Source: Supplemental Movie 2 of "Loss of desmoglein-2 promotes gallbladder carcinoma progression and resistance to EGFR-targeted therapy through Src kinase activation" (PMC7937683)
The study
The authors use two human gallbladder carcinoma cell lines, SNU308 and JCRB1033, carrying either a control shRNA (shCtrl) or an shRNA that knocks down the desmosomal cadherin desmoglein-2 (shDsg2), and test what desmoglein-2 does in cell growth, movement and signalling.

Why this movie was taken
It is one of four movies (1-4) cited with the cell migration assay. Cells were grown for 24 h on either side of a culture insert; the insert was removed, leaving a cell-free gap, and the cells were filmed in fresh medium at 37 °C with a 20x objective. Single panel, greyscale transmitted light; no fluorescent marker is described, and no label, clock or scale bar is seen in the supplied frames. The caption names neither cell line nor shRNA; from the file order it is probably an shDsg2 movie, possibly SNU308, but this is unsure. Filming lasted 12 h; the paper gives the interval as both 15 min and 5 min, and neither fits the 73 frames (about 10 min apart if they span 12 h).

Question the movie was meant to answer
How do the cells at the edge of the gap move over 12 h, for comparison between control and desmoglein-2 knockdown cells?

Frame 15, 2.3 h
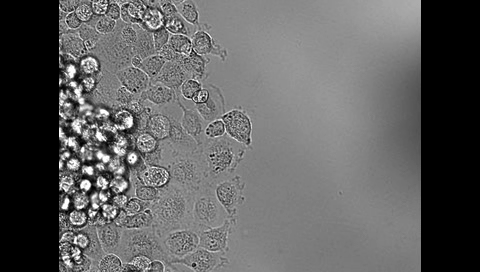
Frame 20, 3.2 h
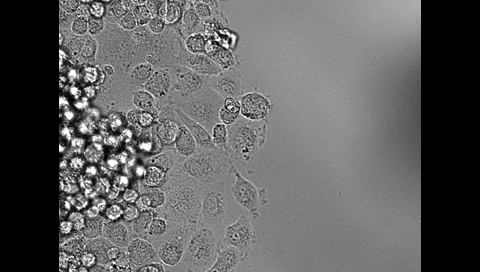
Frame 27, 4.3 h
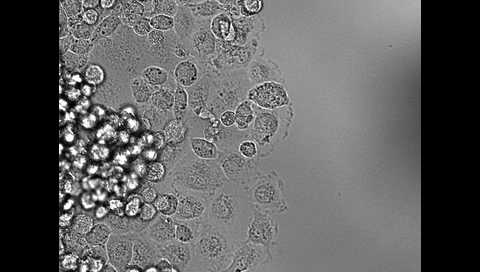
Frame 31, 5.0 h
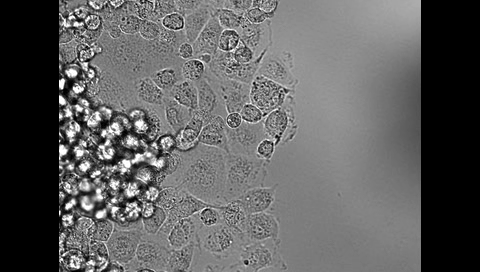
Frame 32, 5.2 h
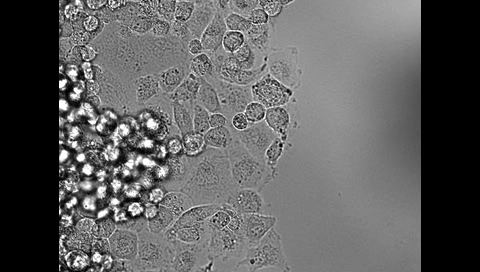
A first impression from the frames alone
The clear patch may be one giant, very flat cell. Seen: from about 2.3 h the patch has a smooth outline and a faint granular centre unlike the empty gap. The centre barely moves from about 4 h while cells around it advance, round up and re-spread. The patch spans several ordinary cell widths, and neighbours skirt it rather than crawl over it although it looks open. Inference: a polyploid or senescent giant cell fits. Substrate coated with residue, or several very thin cells, could look alike.

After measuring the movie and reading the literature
A clear patch is probably one large flat cell
A smooth patch behind the moving front of gallbladder cancer cells is not bare dish but living, very thin cell, most likely one unusually large spread-out cell that moves far less than the advancing front; whether it is polyploid or senescent cannot be seen.

What cannot be tested comes first: the movie has no DNA, membrane or senescence marker, and there is one patch in one of four movies. Polyploidy, senescence and any role of desmoglein-2 remain open.

Behind the upper front lies a smooth area that looks like a hole among the cells. It is not one. Its interior has 5-8 times the texture of the empty gap, and that texture changes slowly. At a fixed position its correlation is 0.67 after one frame and zero after twelve; the gap background still holds 0.73, and ordinary cells fall to 0.17 after one frame. Residue on the dish should behave like the gap. The patch behaves like a slow living cell.

From about frame 50 it has one rounded margin and one granule zone, with no border seen across it in averaged frames. I judge it to be one thin cell (about 72%). No nucleus is resolved, so two cells with hidden borders remain possible. Its outlined area rises from 1836 px2 at frame 24 to about 3400-3750 px2 at the end. Seven other flat areas measure 798-2654 px2 and four in the matched control 1156-2095 px2. It is the largest outlined, but not by far. Its centre shifted 11-20 px, depending on the measure, while the front advanced about 130 px.

The first reader needs three corrections. The open area in frames 22-49 is composite. Small cells lay over or in it in frames 7-19, so avoidance holds only for the core after about frame 22. A flat area was present from the start, but cannot be followed through frames 6-11.

An ordinary cell, stretched or uncovered as neighbours leave, explains much of this. The control movie holds a smaller flat cell of similar look, which speaks against a knockdown-specific cell. The other two movies show another cell line.

The paper reports only distance migrated. Fig. 2d shows the same heap and patch, unmarked, labelled JCRB1033 shDsg2. Giant cells in unstressed tumour lines are known, flat drug-induced giant cells have been filmed, and desmoglein-2 loss widens cell spreading elsewhere. This is a real but ordinary sighting. Counts in control and knockdown sheets, with DNA and membrane stains, would decide whether it matters.

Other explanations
1. Bare dish or substrate residue: about 0.03. Residue should stay fixed like the gap; this pattern loses all correlation by 12 frames and has 5-8 times the texture.
2. Two or more very thin cells with hidden borders: about 0.25 for the late patch; favoured for the whole open area at frames 22-49.
3. An ordinary cell stretched or uncovered as neighbours leave: about 0.45, compatible with a single cell. For: visible area rises as the sheet advances; other flat cells reach 2654 px2; a similar smaller one is in the control. Against: it remains the largest and clearest. Overlying cells leaving could also make the visible area grow without real spreading.
4. Wider spreading from desmoglein-2 loss: cannot be tested with one cell; the similar cell in the control weakens it.
5. Focus or display artefact: about 0.01; neighbours are sharp in the same frames and the outline lasts about 60 frames.

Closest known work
Nearest: PMC5923373 (opened, passages): tumour lines contain polyploid giant cells, shown also in non-stressed MDA-MB-231 cultures. Same: rare large cell in an untreated carcinoma line. Differs: giant cells are defined there by genomic content; here no DNA data, other tumour, live migration. What is left as new: only the sighting of one such large flat cell in a filmed gallbladder carcinoma sheet.
PMC6199859 (opened, passages): staurosporine makes A549 cells flat, giant and non-dividing in time-lapse. Differs: drug-induced; its threefold-diameter criterion is not met against spread neighbours here.
PMC8225821 (opened, passages): desmoglein-2 loss increases spread area of A431 cells. Same gene; a population effect, not one large cell in a sheet.
PMC2891998 (opened, passages): spontaneous senescent progeny in breast cancer lines, found by staining.
PMC12611794 (opened, passages): desmoglein-2 and matrix genes in keratinocytes.
PMC10380821 (opened, passages): review of polyploid/senescent giant cells.
PMC6647153 (opened, passages): gallbladder line with varied cell shapes; no giant cell in passages read.

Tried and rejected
Template tracking of the core drifted (x reached 175) and mean-shift tracking ran off to other cells; neither is used. Low-texture segmentation merges adjoining flat cells and, in Movie 1, cuts cells into parts; it is used only to show the area is composite and for a rough comparison. Gap values after about frame 46 in a check are contaminated by arriving cells; a check uses a clear window. The first report gave only the smallest centre movement (11 px) and miscounted seven outlined flat areas as six; both are corrected. Literature searches found no direct match.

